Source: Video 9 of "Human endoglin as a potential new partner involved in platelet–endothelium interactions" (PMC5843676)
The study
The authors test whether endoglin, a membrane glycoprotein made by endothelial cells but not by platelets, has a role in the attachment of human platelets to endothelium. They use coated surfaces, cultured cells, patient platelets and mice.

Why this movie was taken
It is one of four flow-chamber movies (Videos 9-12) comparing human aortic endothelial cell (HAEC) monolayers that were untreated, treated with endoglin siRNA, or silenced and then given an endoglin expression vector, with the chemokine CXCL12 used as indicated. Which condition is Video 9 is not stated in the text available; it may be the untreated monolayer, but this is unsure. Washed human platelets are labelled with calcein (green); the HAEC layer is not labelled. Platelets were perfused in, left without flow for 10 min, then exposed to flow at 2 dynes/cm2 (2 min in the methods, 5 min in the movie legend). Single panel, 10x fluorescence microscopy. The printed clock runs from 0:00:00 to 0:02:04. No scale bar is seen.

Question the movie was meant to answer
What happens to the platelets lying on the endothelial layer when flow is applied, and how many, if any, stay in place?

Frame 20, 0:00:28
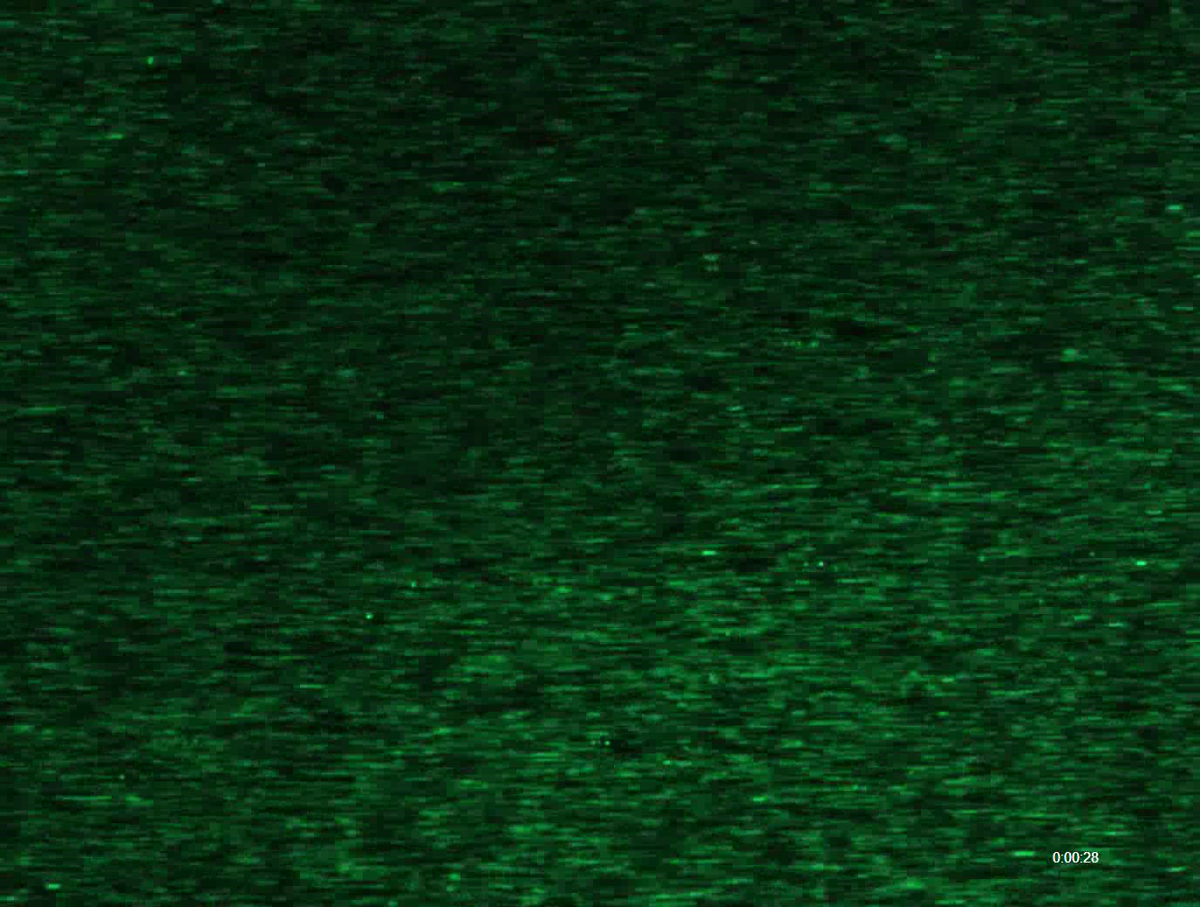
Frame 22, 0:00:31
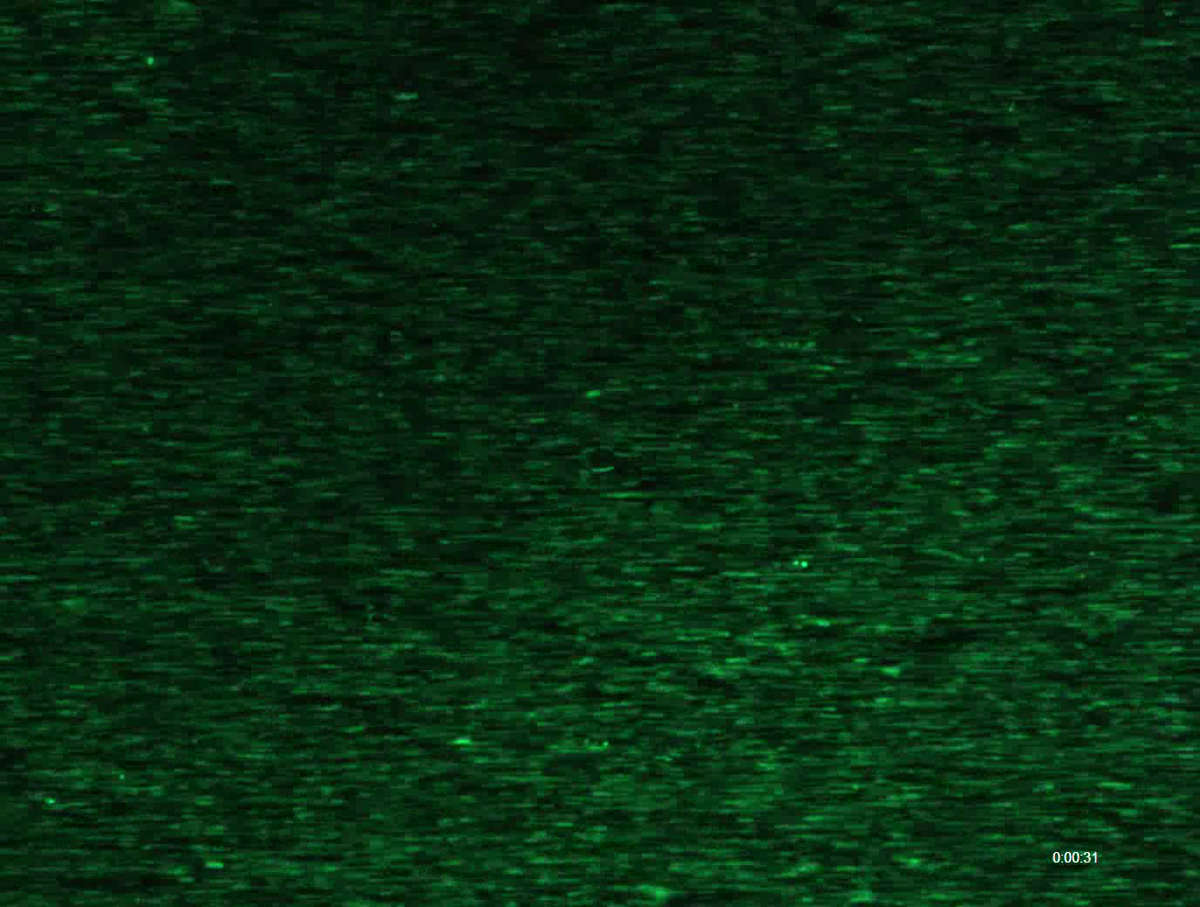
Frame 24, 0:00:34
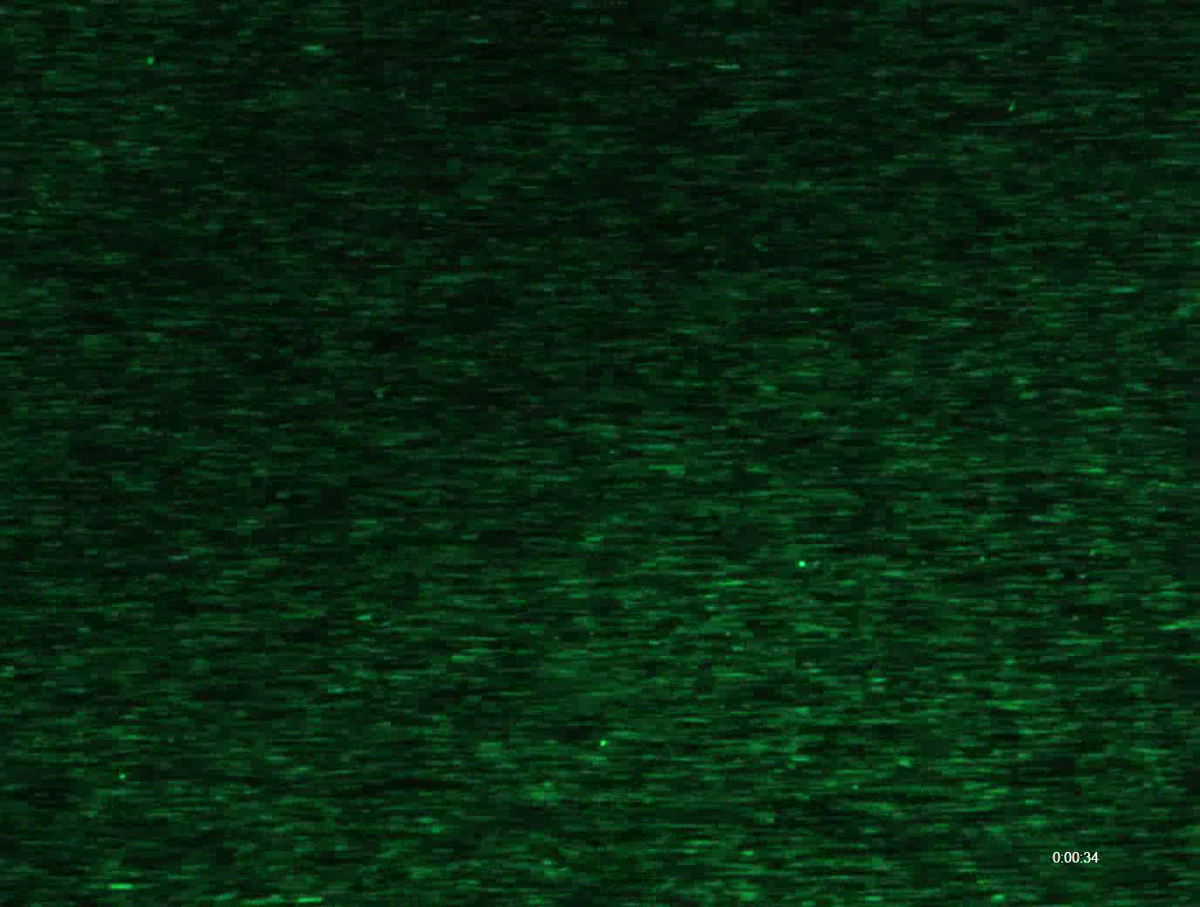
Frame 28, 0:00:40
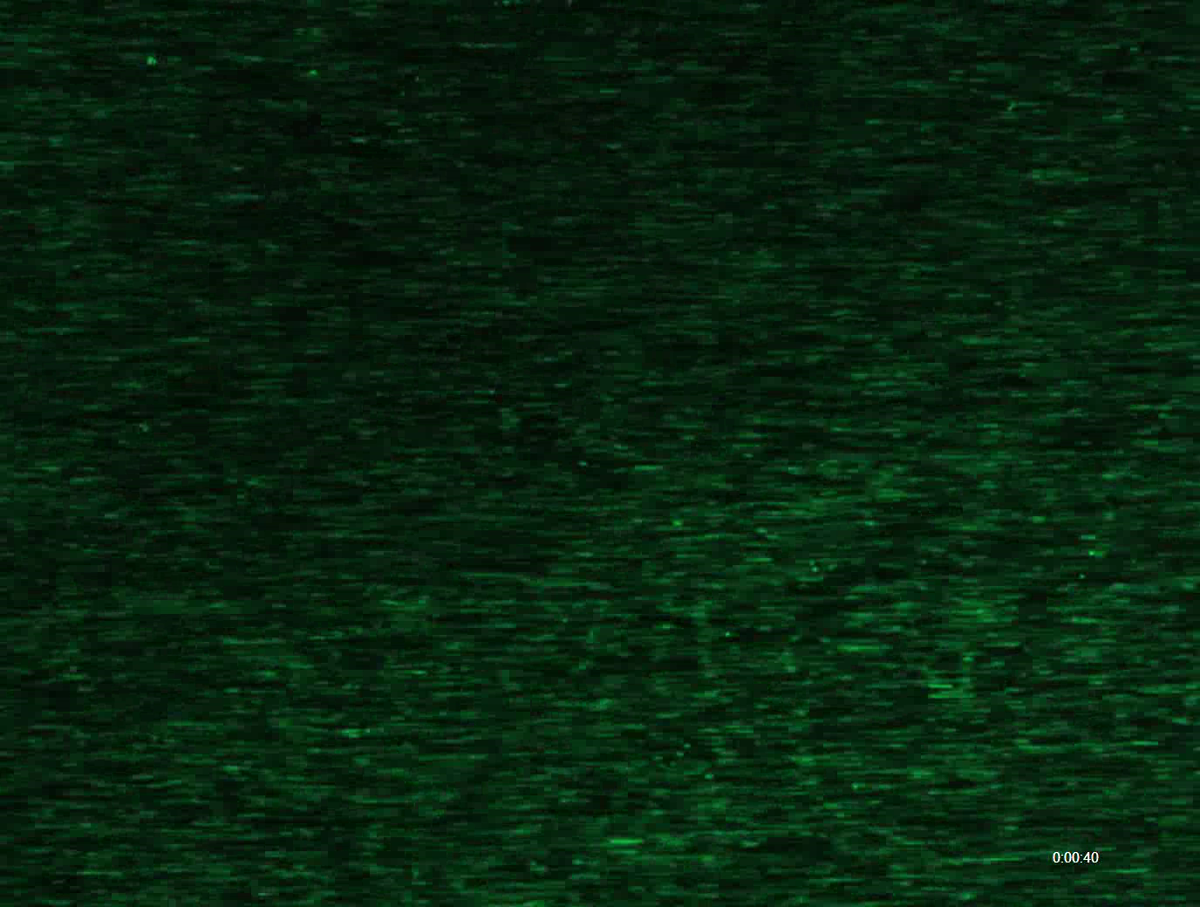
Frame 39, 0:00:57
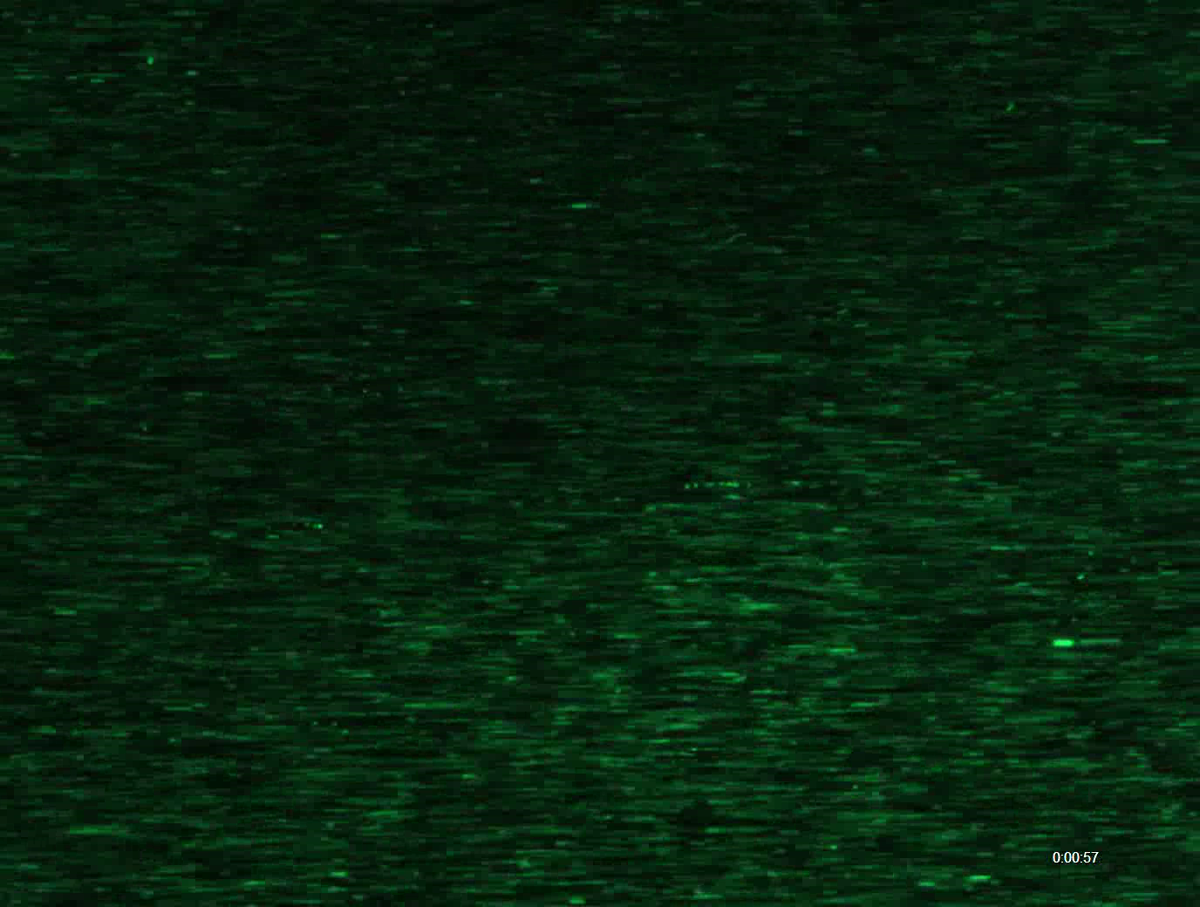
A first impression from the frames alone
Two creeping platelets more than a minute apart use the same flow line and brake at nearly the same spot. Seen: the platelet that creeps from frame 20 and nearly stops by frame 24 (0:28-0:34), and the bright one that creeps from frame 69 and nearly stops at about frames 74-81 (1:42-2:00), lie on the same line. They come to rest at the same place within about one or two platelet widths, as read from the contact sheets. The first is gone by 0:36, so the second is probably a different cell. Faint dots recur on this line a few platelet widths upstream of the stop in between (about frames 27-31 and 43-50), and another faint dot recurs further upstream on the line. The notes treated the two creepers as unrelated. Inference: the braking may belong to a local endothelial feature, such as an anchored von Willebrand factor string, a junction, exposed matrix or one ligand-rich cell, rather than to an unusually sticky platelet. With thousands of passing cells, a repeated stop at one site by chance seems unlikely but has not been tested.

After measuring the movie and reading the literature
Two platelets brake at one spot, minutes apart
In one movie of an untreated endothelial layer, one pair of bright platelets arriving about 78 seconds apart slowed on the same flow line and stopped within about one platelet image of each other; stops in this movie cluster along the flow, as if on threads, but reuse of an exact spot is not proved and no thread was stained.

Video 9 shows washed, calcein-labelled platelets on HAEC alone, without CXCL12 or siRNA. The pair of stops is real; its cause is untested, since nothing but platelets is labelled.

The first platelet moves from x=820 to 801.5 in frames 20-24 and has left the spot at 25. The second is followed from x=848 at frame 69 to 798 at 82. The stops are at 0:31-0:34 and 1:49-2:01. They end about 4 px apart along the flow and 1 px across it, where a still dot is 4-6 px wide. Between them the spot is close to background in most frames, so one bright cell did not sit there throughout. A weak dot was however present at 796-797 from frame 66, and the second platelet ran up to it and merged.

This is one pair among seven bright transient stops, in 1 of 4 HAEC movies. Random placement gives such a pair in 0.3-0.5% of trials, but the pair was chosen first. The proper test asks whether exact spots are reused more than their lines predict. After merging fragments of the same dot, Video 9 has 10 pairs against 3 at the loosest threshold (p=0.002), but 3 against 1.5 (p=0.17) and 2 against 1.2 (p=0.34) at stricter ones; the loosest also gives an excess in Videos 10 and 12. Exact reuse is therefore not established.

What does stand out is alignment. Stop sites pair along the flow 27 times and across it never, though 14 of the 25 aligned sites lie on three lines. On two other lines rows of dots form: at y=776 one dot becomes about six within eight frames, and at y=484 dots slide together and then stay. Along-flow bias also occurs in Videos 11 and 12, and hardly in 10.

A flow-aligned adhesive thread, probably VWF, fits best, with contact between platelets as a likely immediate brake. The paper stains fibril-like VWF on untreated HAEC and proposes VWF for residual binding. Its flow figures show bulk values and stills only. Washed platelets on VWF strings are already known on stimulated endothelium at 2.5 dyne/cm2, and a review holds that stimulation is needed. What is left as new is a single pair and a few rows on an untreated layer. VWF staining or GPIb blockade would decide it.

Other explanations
1. Platelet against platelet: the second creeper runs up to a weak dot at 796-797 and merges with it, and the first had a dot at 796 beside it. Seen directly; may be the immediate brake (0.4) and is compatible with a thread. Against as the whole cause: does not explain the along-flow rows.
2. Point-like patch, junction, exposed matrix or ligand-rich cell: would give reuse. Against: 27 vs 0 bias and rows. 0.2. Not testable without stains.
3. Chance on a busy line: 0.3-0.5% for bright pairs placed by brightness, but picked post hoc, and on fixed lines p=0.17-0.34 at the two stricter thresholds. 0.15.
4. One platelet throughout, dimmed: near-background trace in most of 25-71, and the second is tracked in from x=848. Under 0.05 for the bright cells; a very dim resident at 797 is not excluded.
5. Repeated frames, drift, compression: repeats only at 16, 17, 21; drift at most 3 px. Under 0.05 for the main events; higher for dim dots.
6. One stop-and-go cell drawn as a row within one exposure: possible for brief rows (frame 18); does not fit y=484, present for about 45 frames.

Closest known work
Nearest: PMC5742325 (opened, passages): washed platelets on TNF-alpha-treated HUVEC at 2.5 dyne/cm2 form platelet-VWF strings. Same: washed platelets, endothelium, near-equal shear. Differs: stimulated, fixed, VWF stained, no site reuse.
PMC7197795 (opened, passages): strings on histamine-stimulated HUVEC imaged live with GPIb-alpha beads at 5 dyne/cm2. Differs: beads, stimulated.
PMC4284388 (opened, passages): review; translocation on VWF; strings only upon stimulation (cites Andre 2000, not opened).
PMC8652131 (opened, passages): VWF strings on activated endothelium recruit platelets.
PMC5843676 (source): VWF fibrils on untreated HAEC, not linked to stops.
Left as new: only one pair of successive stops and a few live rows on an untreated layer, with the thread unproved.

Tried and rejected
Raw reuse count (36 or 9 pairs, null about 1): rejected, mostly one static dim dot whose detection flickers.
Empty-gap pairs: 6 against 6.24 on fixed lines (p=0.6), but that null was not filtered for empty gaps. Matched null: 13 vs 7.92 (p=0.066), 6 vs 5.39 (p=0.45), 3 vs 2.98 (p=0.57); counted by separate places the 20 and 25 thresholds give 2 and 1, fewer than expected on fixed lines (3.53, 2.22) and not in excess of 2D scatter (p=0.14, 0.32). This null may be inflated by fragments, so fragments were merged, with mixed result as stated.
Row counter: 4 row-instances along, 0 across in Video 9, 0 in the others; it missed the visible y=484 row, so its zeros are weak.
Cross-correlation for flow direction was inconclusive after frame 2. First detector run gave no output. No size calibration; speeds are in pixels.

